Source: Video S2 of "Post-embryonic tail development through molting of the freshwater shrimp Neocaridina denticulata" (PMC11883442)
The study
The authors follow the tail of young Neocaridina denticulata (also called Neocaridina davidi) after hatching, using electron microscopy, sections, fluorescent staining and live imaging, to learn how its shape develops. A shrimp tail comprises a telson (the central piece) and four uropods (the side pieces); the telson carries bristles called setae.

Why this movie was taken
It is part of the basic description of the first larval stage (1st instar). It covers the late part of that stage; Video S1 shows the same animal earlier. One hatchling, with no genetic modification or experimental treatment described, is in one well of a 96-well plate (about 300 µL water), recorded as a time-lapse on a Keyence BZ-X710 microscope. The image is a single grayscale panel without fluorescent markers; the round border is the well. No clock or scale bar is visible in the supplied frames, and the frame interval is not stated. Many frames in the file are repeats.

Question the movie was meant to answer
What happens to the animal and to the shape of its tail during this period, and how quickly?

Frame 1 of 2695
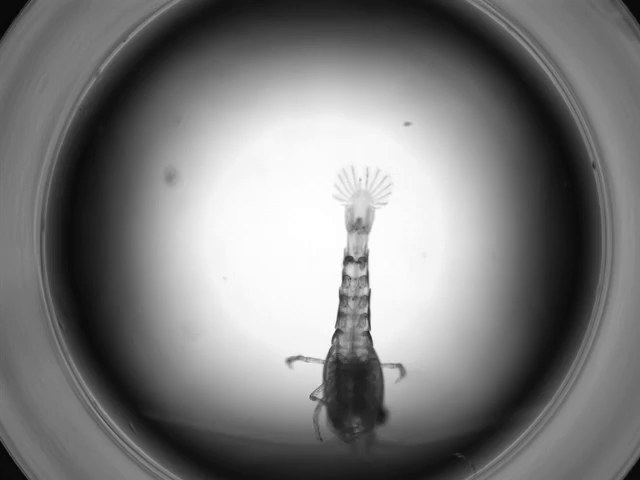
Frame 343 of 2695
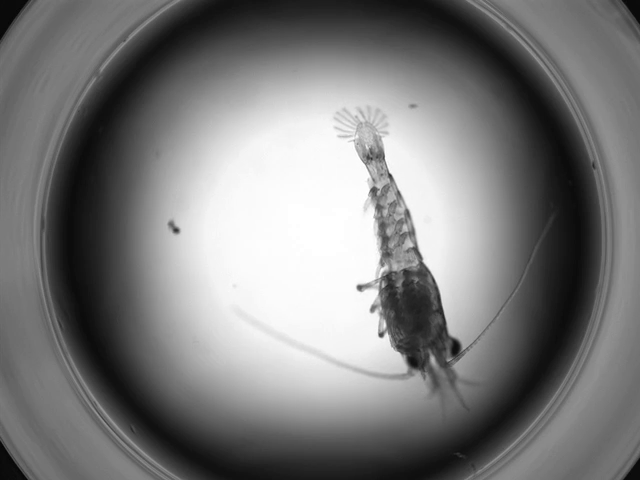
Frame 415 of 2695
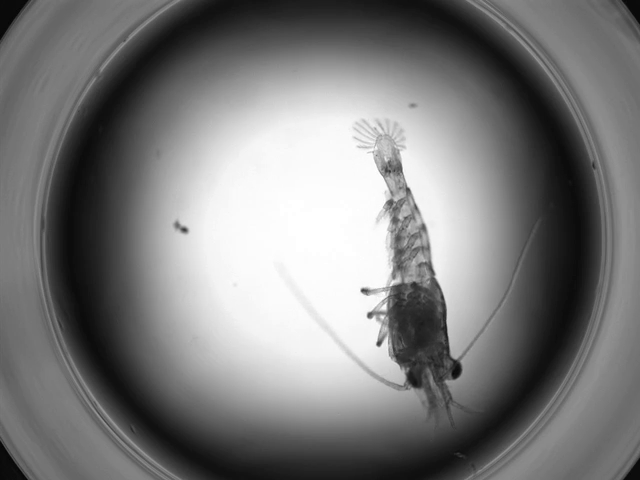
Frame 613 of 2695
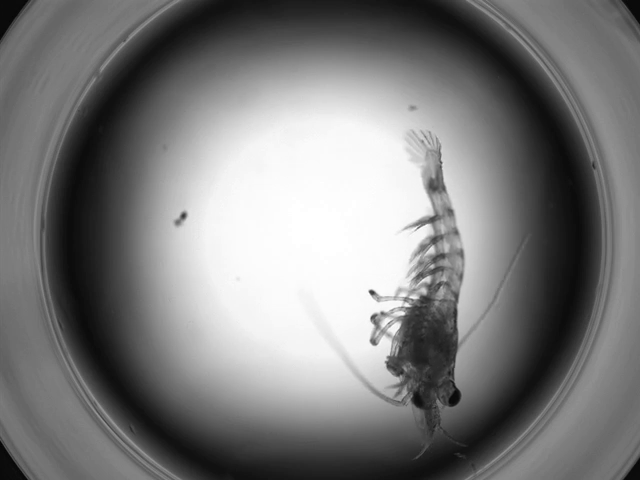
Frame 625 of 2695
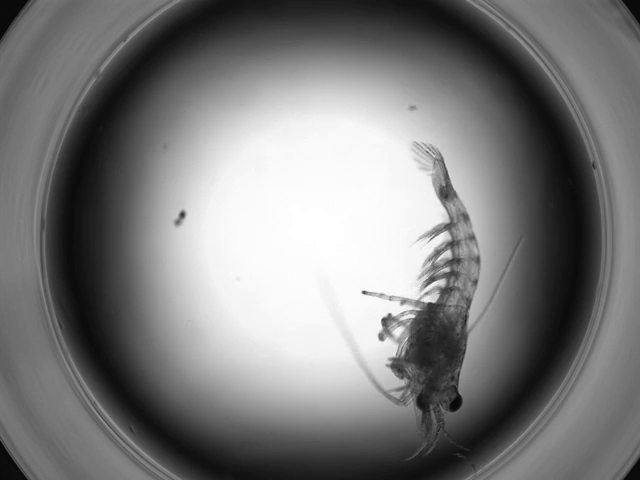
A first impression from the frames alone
One moult exchanges a single paddle for a fan with a free side blade. Seen in frames: the first-instar telson is one setose paddle at frame 1, and the shell keeps that tail to the end. The released animal carries separate setae-fringed blades behind a narrow sixth segment, clearest at 2387-2541, 2593 and 2695. Inference: uropods were probably built folded under the old cuticle and expanded at release. The blades change angle, but no later reshaping is detectable. Overlap prevents counting four uropods.

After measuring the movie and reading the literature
First moult swaps paddle tail for blade fan
A young shrimp enters its first moult with a one-piece paddle tail and leaves it with a fan of separate blades; the source paper already reports this, and shows that the blades were built inside the old shell beforehand.

A newly hatched Neocaridina has a tail that looks like one bristle-edged paddle. The first reader proposed that one moult exchanges it for a fan with free side blades, built beforehand under the old shell. Both parts hold, and both are in the source paper.

Three limits come first. This is one animal and one moult. Four uropods cannot be counted, because blades overlap. Elongation could not be measured: lengths before (about 39 pixels) and after (38-48) overlap, and tilt and focus could hide a change of a fifth.

What is seen is clear. In 19 of 19 face-on frames scored before the moult, the outline is smooth and no blade lies outside it. Video S1, the same animal earlier, agrees in its sampled frames, one too blurred to score. The animal leaves its shell between kept frames 1746 and 1751, and the shell carries the old one-piece tail. The new tail is too blurred to score until 1786, but a fringed fan with a rounded side blade is readable at 1821-1831. One blade stands well apart at 2541 and 2621-2691.

No other movie shows a released fan (0 of 5). The matching half does repeat: Videos S5 and S6 each end on an empty one-piece tail with its setae (2 of 2), and in both the tissue had drawn away from the old cuticle first. The plots in S7 and S8 both step longer at their after-moult point.

The reader overlooked darker lobes already present inside the paddle. The paper explains them. Its text reports the branching and says it takes a few minutes, citing this movie. Figure 1 shows both tails and labelled primordia; Figure 2 a cuticle partition at 1 hour and separation before ecdysis; Figure 3 premoult furrows. Supplementary Figure S1 shows separate, furrow-free blades afterwards, and S2 a new cuticle beneath the old.

What is untested is the cause. That unfolding furrows drive the expansion is the authors' suggestion, and no movie resolves it. A short expansion during the blurred interval cannot be excluded.

The nearest other paper I opened describes millipede legs formed wrinkled under the cuticle before a moult. The earlier Neocaridina studies cited by the paper were not opened. The finding is real and correctly read, but it is the movie's stated result, so its discovery value is very low.

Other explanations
1. Free blades before the moult, merely hidden: about 1%. Against: 0 of 19 face-on frames, one-piece shed tails in 3 of 3 animals, unbranched 0-day micrograph. For: frames 616-1746 are not face-on.
2. Gradual growth of blades after the moult: about 1%. Against: a fan is readable by 1821-1831, and primordia exist from hatching. For: 1751-1786 are too blurred to score, so a short expansion in that gap is possible.
3. View or focus artefact: about 1% for paddle-to-fan; shell and animal are compared in one well and fixed images agree. It does affect angles and lengths.
4. Damage splitting the paddle: under 1%; the shed paddle is intact.

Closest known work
PMC11883442 (opened; source paper): the same finding, from the same movie, plus histology testing the inference. It cites earlier Neocaridina work (refs 29, 30) for the first-moult tail change; not opened.
PMC10111702 (passages opened): millipede legs form wrinkled under the cuticle and are freed at a moult. Same principle; differs in animal, appendage and the external transparent protrusion, which the source paper says this shrimp lacks.
Searches returned nothing closer. Nothing is left as new; the side lobes I noted inside the paddle are also in the paper.

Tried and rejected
Tests that could not be completed: (a) telson elongation and later reshaping from straightened tails: tilt, focus and the dark rim give errors as large as the roughly 25% change in Fig. 1D; before and after lengths overlap (about 39 against 38-48 px), so on its own this measurement does not show elongation. (b) Timing in minutes: release lies between kept frames 1746 and 1751, but no interval is given. (c) Counting blades with contrast enhancement: one side blade is clear, the rest overlap. (d) Scoring blades right after release: not possible at 1751-1786. (e) Watching unfolding directly: no movie shows it. Corrected: 'single paddle' describes the outline only, since lobes lie inside it.

